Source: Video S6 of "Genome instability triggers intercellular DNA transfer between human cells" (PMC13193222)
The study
The authors work with cultured human cells in which genome instability places nuclear DNA in the cytoplasm, for example in micronuclei, and ask whether this has any consequence for nearby cells.

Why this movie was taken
To follow chromatin while cell boundaries are clearly visible. Two populations of hTERT-immortalized human retinal pigment epithelial (RPE-1) cells are co-cultured, one expressing H2B-GFP (chromatin, green) and the other H2B-mCherry (chromatin, red). Both express CAAX-Halo, a plasma membrane label stained with a far-red HaloTag ligand, shown in cyan. The cells were probably treated with CENP-E and Mps1 inhibitors to cause chromosome segregation errors; no cytochalasin D was used. Single merged panel; no green is visible in the last frame, and whether that channel was switched off is not stated. The white arrowhead was added by the authors. The clock starts at 00:00 (units not stated); the methods give 5-min intervals over 16 h and z-projections for this type of imaging. Scale bar 10 µm.

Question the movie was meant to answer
How do labelled chromatin and the plasma membranes of neighbouring cells behave over time, and where is each piece of chromatin located?

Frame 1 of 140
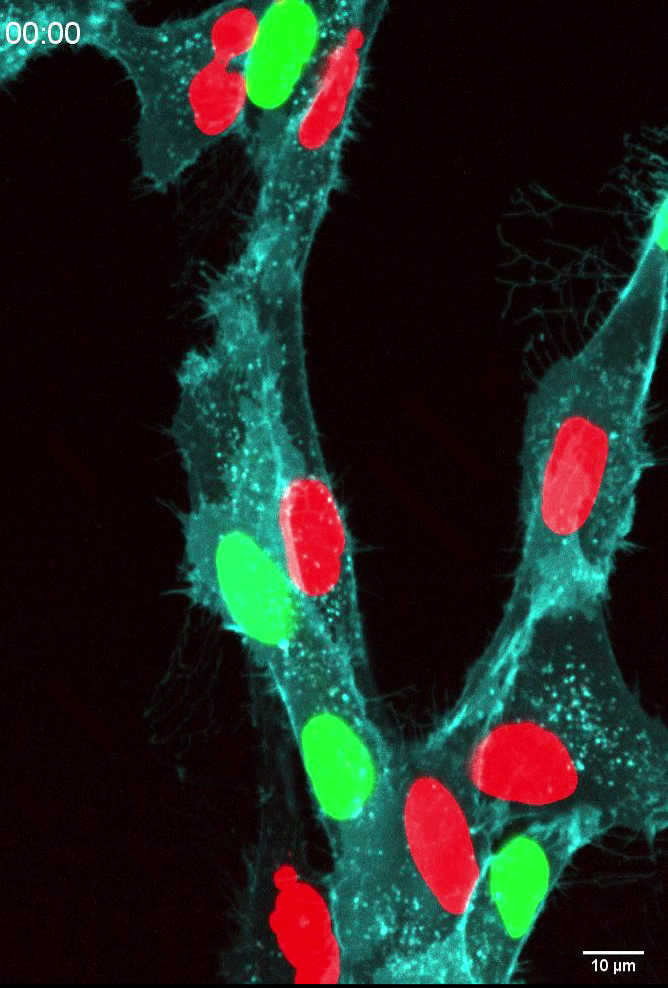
These RPE-1 cells are migratory, adherent epithelial cells, and at this density they form elongated, overlapping strands whose members touch along much of their length. Each cell's origin is written in its chromatin: histone H2B tagged with GFP or mCherry is built into its nucleosomes, so any DNA fragment should keep its source cell's tag. CAAX-Halo, held in membranes by a lipid anchor, outlines both populations. Normally the spindle delivers every chromosome into one nucleus per daughter. CENP-E inhibition leaves some chromosomes unaligned and Mps1 inhibition overrides the checkpoint that would wait for them, so mis-segregated chromosomes can end up in micronuclei. The experiment asks where such DNA goes, including whether it affects or reaches a neighbour.

All visible nuclei are in interphase, with no condensed mitotic chromosomes. Most are smooth ovals, but several H2B-mCherry nuclei are misshapen: one is two-lobed and others carry small terminal buds, consistent with earlier segregation errors. GFP and mCherry nuclei lie side by side, so the lineages are in close contact. The membranes extend filopodia and branched fibres, probably retraction fibres, while internal CAAX puncta are probably endosomes or lysosomes. I see no convincing chromatin fragment inside a cell of the other lineage, and in a projection overlap alone would not prove it.

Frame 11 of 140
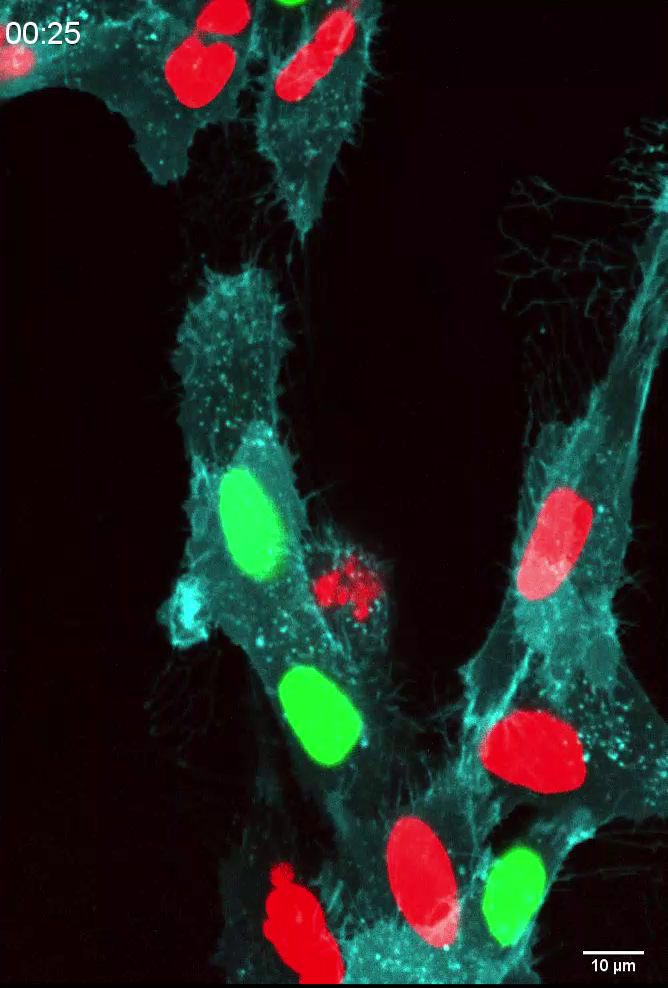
The H2B-mCherry cell in the middle of the left strand appears to enter mitosis. By 00:10 it has withdrawn the long process that ran along its GFP neighbour, leaving thin, straight membrane threads, probably retraction fibres. Its nucleus becomes smaller and rounder by 00:15, and by 00:25 the smooth oval has given way to separate chromatin clumps inside a rounded, filopodia-fringed cell. This fits prometaphase: Cdk1 activity would condense chromosomes and dismantle the nuclear envelope, while adhesions loosen and cortical tension rounds the cell, making room for a spindle. Retraction fibres would keep it anchored.

Apoptotic fragmentation could also produce clumps, but I see no obvious blebbing; the next frames should decide. If this is mitosis, the inhibitors would act now, when kinetochores must attach. The clumps still lie within their own cell's outline, although it abuts or overlaps its GFP neighbour. The other nuclei stay in interphase while their cells migrate.

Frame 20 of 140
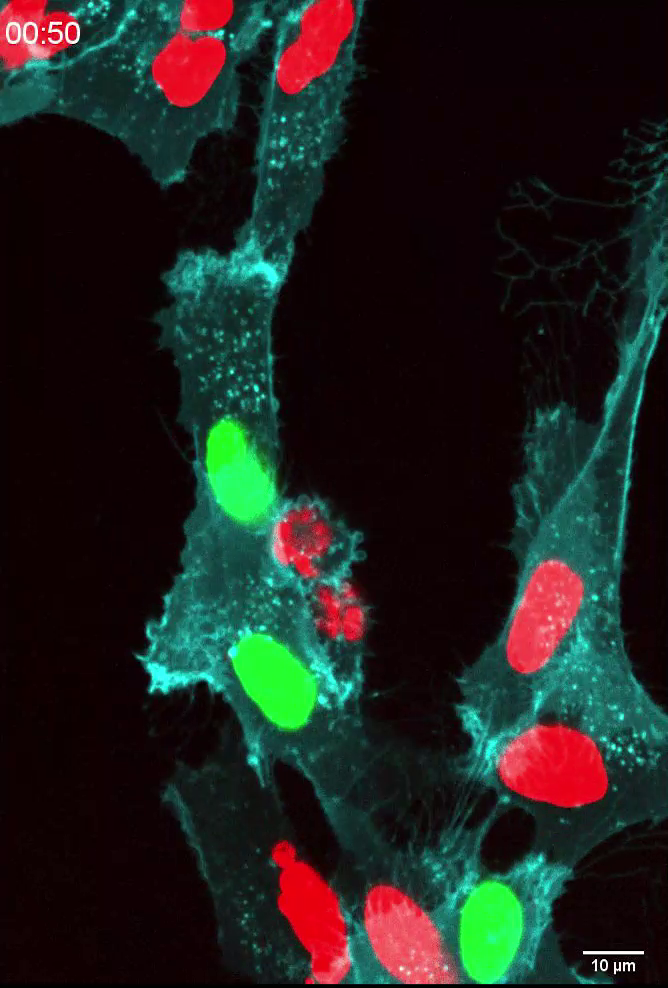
The H2B-mCherry cell has divided, and badly. Its chromatin clumps part into two masses by 00:35, only about 10 minutes after the prometaphase-like stage, with no tidy metaphase plate seen. That haste fits Mps1 inhibition: without the checkpoint, APC/C would trigger anaphase while CENP-E-dependent chromosomes are still unaligned. This two-way split makes apoptosis unlikely as the cause of the earlier clumping.

By 00:50 neither daughter has one smooth nucleus. The upper has a lobed, ring-like mass with separate pieces, and the lower a cluster of small rounded bodies. Scattered chromosomes are probably gathering their own envelopes, making multilobed nuclei and micronuclei. Round membrane blebs around the upper daughter fit the cortical contractility of mitotic exit; cytokinesis is probable, but the cleavage itself is not resolved.

Both daughters press against the GFP cells, yet I see no clear transfer of chromatin. Farther up, an H2B-mCherry cell extends its process until it meets a GFP cell's ruffling front, making another contact between the lineages.

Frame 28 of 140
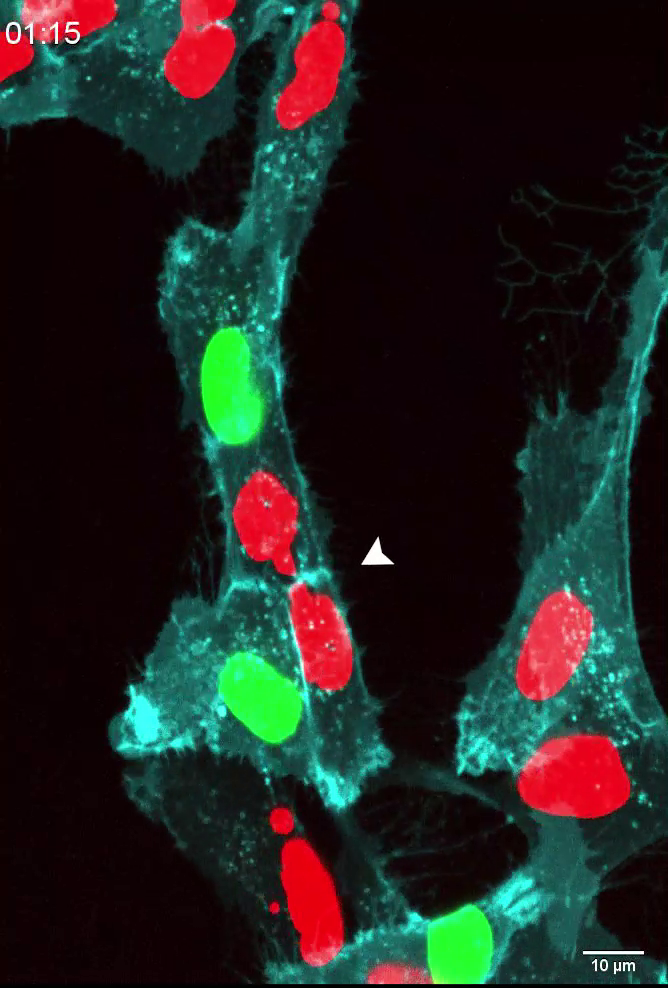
Both daughters are returning to interphase, and their nuclei still reach toward each other across the new cell boundary. By 01:00 a bright CAAX band separates them, which supports the cytokinesis I could not resolve earlier; whether abscission is complete is unclear. Their chromatin swells and fills in over about 20 minutes, as expected when Cdk1 activity falls and rebuilt envelopes import protein. Most clumps coalesce into one main nucleus per daughter, so I overestimated the micronuclei.

From 01:05 the upper nucleus has a tapered tail and the lower a knob, both pointing at the arrowed boundary. They nearly meet there by 01:15, suggesting a chromatin bridge from unseparated or lagging chromosomes caught in the cleavage plane, though I see no continuous thread. The daughters elongate in opposite directions along the GFP cells, which could stretch any bridge.

In the lower strand, an H2B-mCherry bud now appears separate from its nucleus, resembling a micronucleus. I see no clear transfer to a GFP cell.

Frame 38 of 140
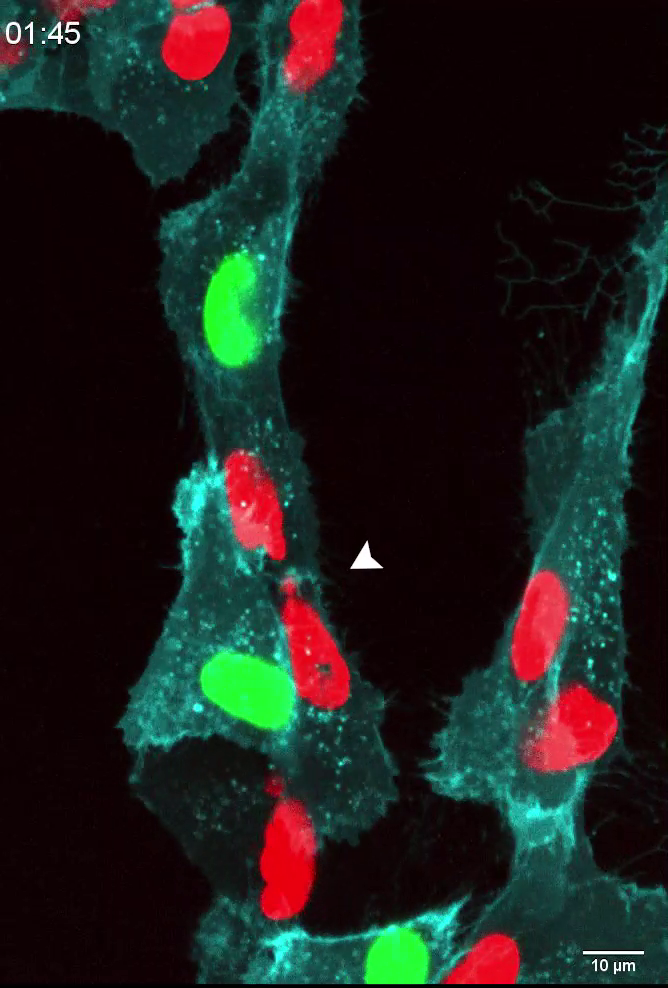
The two daughters keep a chromatin protrusion on each side of their shared boundary while their cell bodies spread. The lower nucleus's knob narrows into a small bud by about 01:25 and stays at the membrane-rich junction, opposite the upper nucleus's tail. A gap persists between them, so a bridge is still only a possibility: it may have broken, be too thin to detect, or never have existed. The bud could be a trapped bridge remnant or a micronucleus still touching its nucleus. A chromatin-poor hole in the lower nucleus probably marks a reforming nucleolus.

The adjacent GFP cell repolarises: ruffling fades at its lower edge, and from 01:30 a new protrusion climbs to the upper daughter's nucleus, probably through Rac-driven actin assembly. Its membrane now lies against or across the region beside the bud, but I see no H2B-mCherry chromatin clearly inside it.

Below, the micronucleus-like body dims as the lower daughter's lamella reaches it; overlap or a focus change could explain this, so I would not call it DNA loss.

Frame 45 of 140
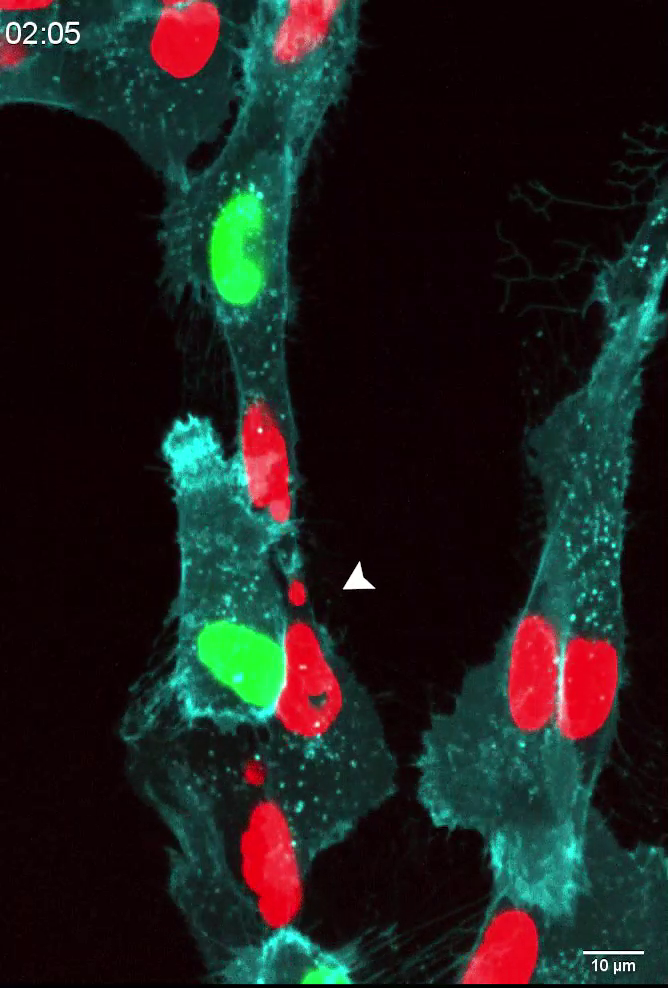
The lower daughter now has a discrete H2B-mCherry micronucleus-like body. Its bud loses visible continuity with the main nucleus by 01:50 and rounds up, and the gap widens through 02:05 as the nucleus pulls away while the body stays near the daughters' junction. It was probably a lagging chromosome or bridge remnant joined by a thin chromatin neck that thinned or broke, although a faint thread could escape detection.

The body sits in a narrow process of the lower daughter, beneath the membrane-rich junction. From 01:50 a membrane-poor gap opens between this junction and the GFP cell, placing the chromatin outside that cell's main body, so I see no transfer.

The GFP cell is migrating toward the upper daughter: its front ruffles, its nucleus follows, and its rear narrows onto retraction fibres, probably through myosin contraction. It still presses against the lower daughter's nucleus. The other micronucleus-like body below remains distinct, so its earlier dimming was not loss.

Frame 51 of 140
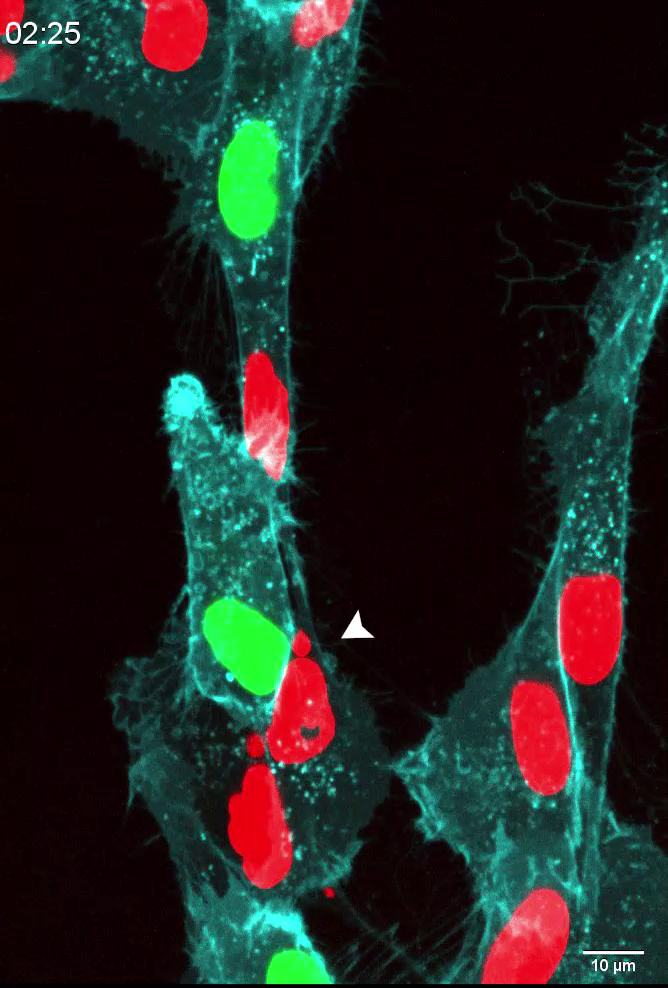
The lower daughter draws its H2B-mCherry micronucleus-like body back toward its nucleus. The body closes the gap that had opened by 02:05 and lies against or just above the nuclear tip by 02:25. It takes on a pointed shape facing the junction. The narrow process holding it was probably shortening, though dynein-driven movement or recoil of an undetected chromatin thread could do the same. Its separation at 02:05 was therefore not lasting, and a tether remains possible. Moving with the daughter supports it being inside that cell, but it now abuts the GFP cell's boundary, where a projection cannot exclude overlap. I see no transfer.

The upper daughter's nucleus moves away and its tail smooths, as the membranes between the siblings thin into strands. The GFP cell keeps advancing, its front narrowing and its flank overlapping the upper nucleus.

Across the gap, an H2B-mCherry cell extends a tapered protrusion that reaches the lower daughter's lamella. A tiny H2B-mCherry speck, visible from 02:15 among fibres below, could be a chromatin fragment, but its host is unclear.

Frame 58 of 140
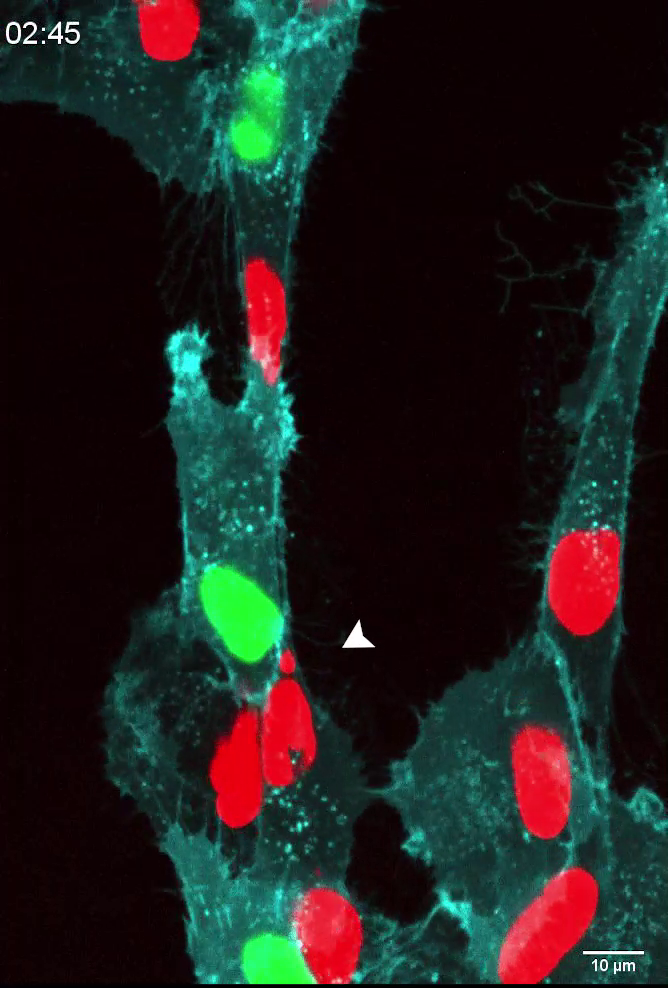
The lower daughter keeps its H2B-mCherry micronucleus-like body at its nuclear tip, and the two behave as a unit. The nucleus tapers toward the body, which touches it from 02:30 to 02:40 and sits just off the tip by 02:45. This suggests a shared pull or persistent tether, though confinement in a narrow process could do the same. As the GFP nucleus advances toward the upper daughter, the body stays behind with its own nucleus beside the GFP cell's trailing flank. I see no transfer.

The second body dims sharply from 02:30 and shifts toward the GFP cell's rear, while its neighbouring mCherry nucleus moves up beside the lower daughter's. It may be leaving focus, or losing H2B after envelope rupture; entry into the GFP cell is unproven.

The mCherry cell across the gap withdraws its contact by 02:30, then probes again and reaches the lamella by 02:45. Farther up, a GFP nucleus becomes two-lobed and dimmer centrally as it moves, probably deforming or tilting rather than dividing.

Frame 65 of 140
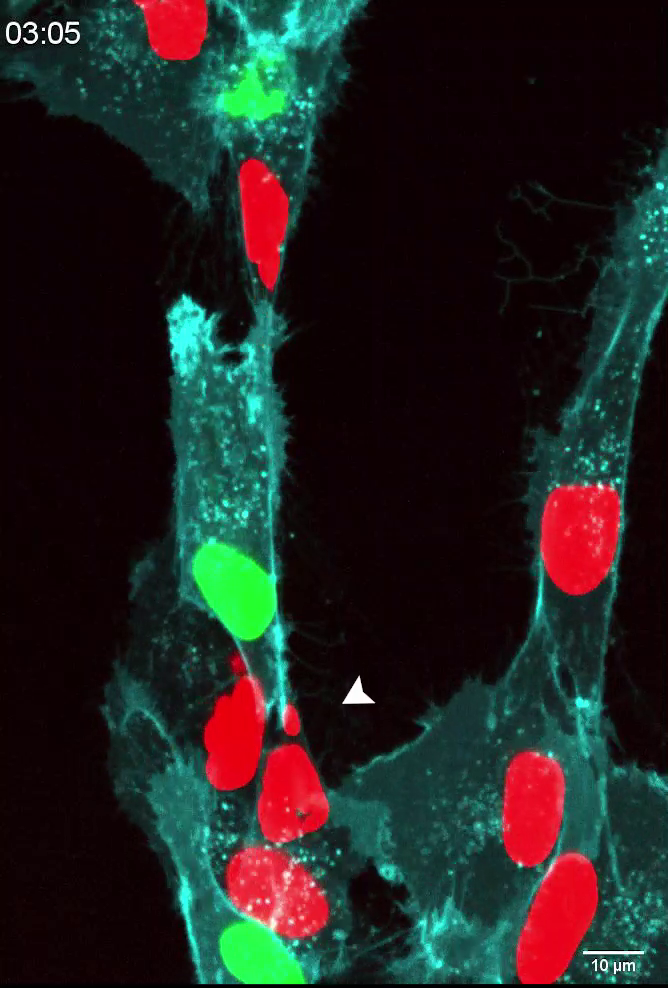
The lower daughter moves its nucleus about 10 µm away from the GFP cell, and its H2B-mCherry micronucleus-like body comes along. The two look joined at 02:55, are pinched at 03:00 and have separated by 03:05, with the body stretched toward the junction. A membrane-rich strand, probably the GFP cell's tapering rear edge or a remnant of the sibling junction, now ends at the body. Opposing pulls from this adhesion and the retreating nucleus could explain the stretching. The GFP cell is close enough to grip or take up the body, but I see no enclosure or transfer.

The second body reappears clearly by 03:00, above its neighbouring nucleus and just outside the GFP cell's tapering rear. Its dimming was therefore probably a focus effect, and lasting H2B loss is unlikely.

The mCherry cell across the gap broadens its contact into a lamella overlapping the lower daughter. Farther up, the GFP nucleus becomes ragged and clumped, so my deformation reading is weaker; mitotic entry or apoptosis is possible.

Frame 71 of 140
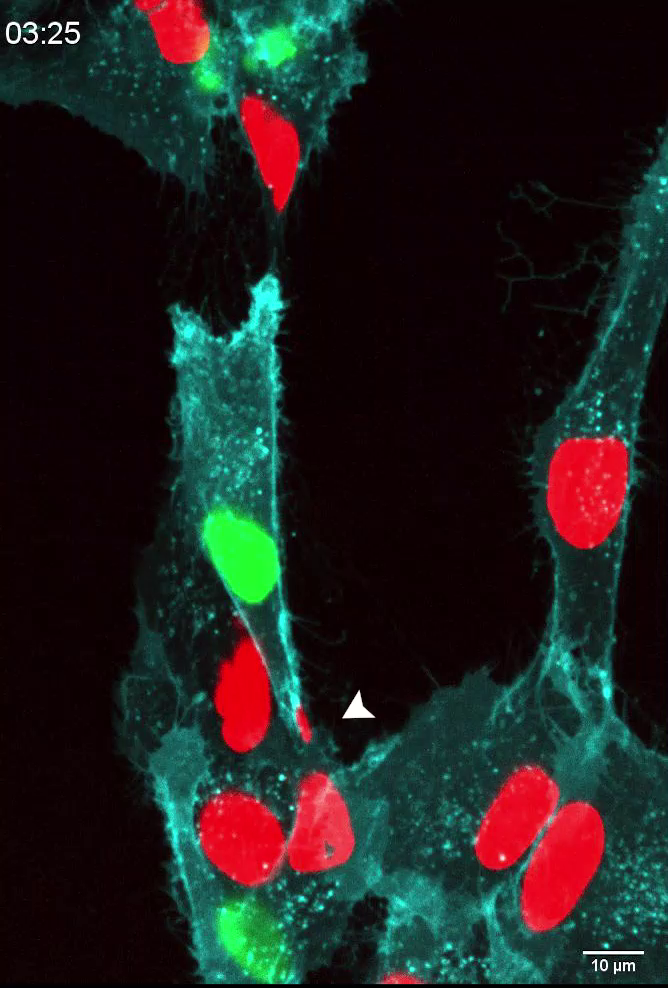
The lower daughter's nucleus leaves its micronucleus-like H2B-mCherry body behind, reversing their earlier movement as a unit. The body stays close to the nuclear tip through 03:15, then the gap widens to about 5 µm by 03:25. It narrows into a spindle alongside the membrane-rich tip of the GFP cell's tapering rear, so it now follows that junction rather than its nucleus. The body is probably pinned there by adhesion and squeezed or pulled lengthwise as the GFP nucleus advances the other way. A thin membrane process of the lower daughter may still surround it; early engulfment or trogocytosis by the GFP cell is possible, but I see no enclosure.

The second body grows faint again, still above its own nucleus, so it gives no sign of transfer.

Farther up, the ragged GFP chromatin parts into two unequal, blurred masses from 03:10, and they spread apart by 03:25. This favours another faulty anaphase over simple deformation, though apoptotic fragmentation remains possible.

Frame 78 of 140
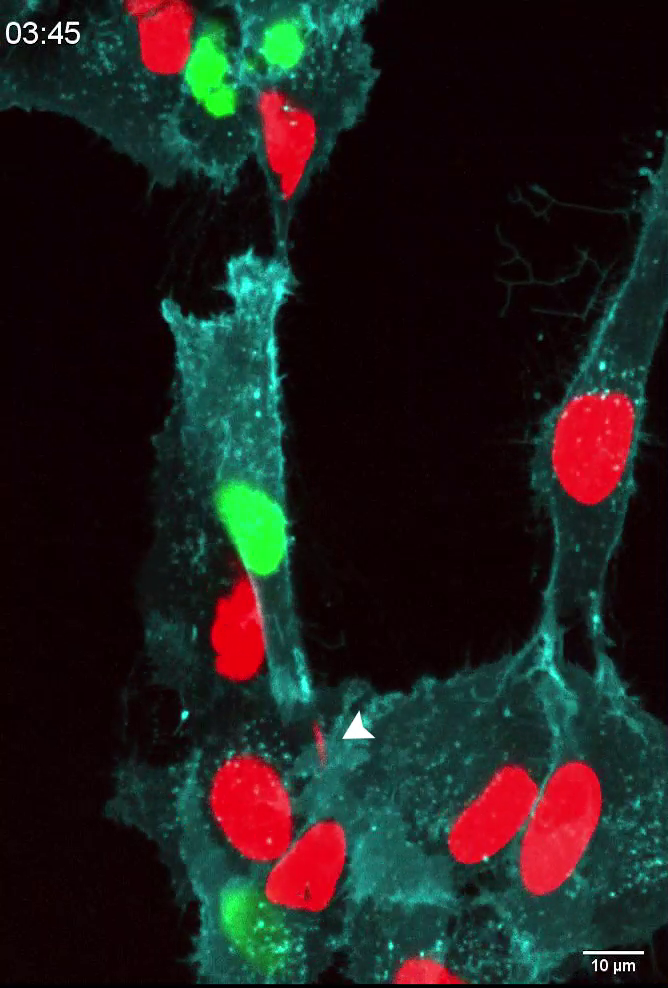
The GFP cell shortens its rear and, for now, loses visible contact with the H2B-mCherry body, which weakens engulfment by that cell. Still beside the tail at 03:30, the body lies at its tip by 03:35 as a slender rod, about 8 µm long and under 2 µm wide, and by 03:45 roughly 3 µm of dimmer membrane separates the two. The lower daughter's nucleus retreats the other way, widening its gap to about 9 µm, so the rod probably lies in a thin, stretched process of that daughter.

The mCherry cell across the gap spreads its lamella up to the rod, or across it, by 03:40. This neighbour carries the same tag, so H2B could not reveal a transfer here; only membranes could, and I see no enclosure. By 03:45 the rod is thinner and dimmer, which could mean further stretching, focus drift or H2B loss.

A third, smaller H2B-mCherry speck shows by 03:35-03:40 near the rod, among CAAX puncta of an mCherry cell. It is not the second body, which still sits on its own scalloped nucleus.

Farther up, the GFP masses become compact, lobed bodies, favouring nuclear reassembly after a faulty division over apoptosis.

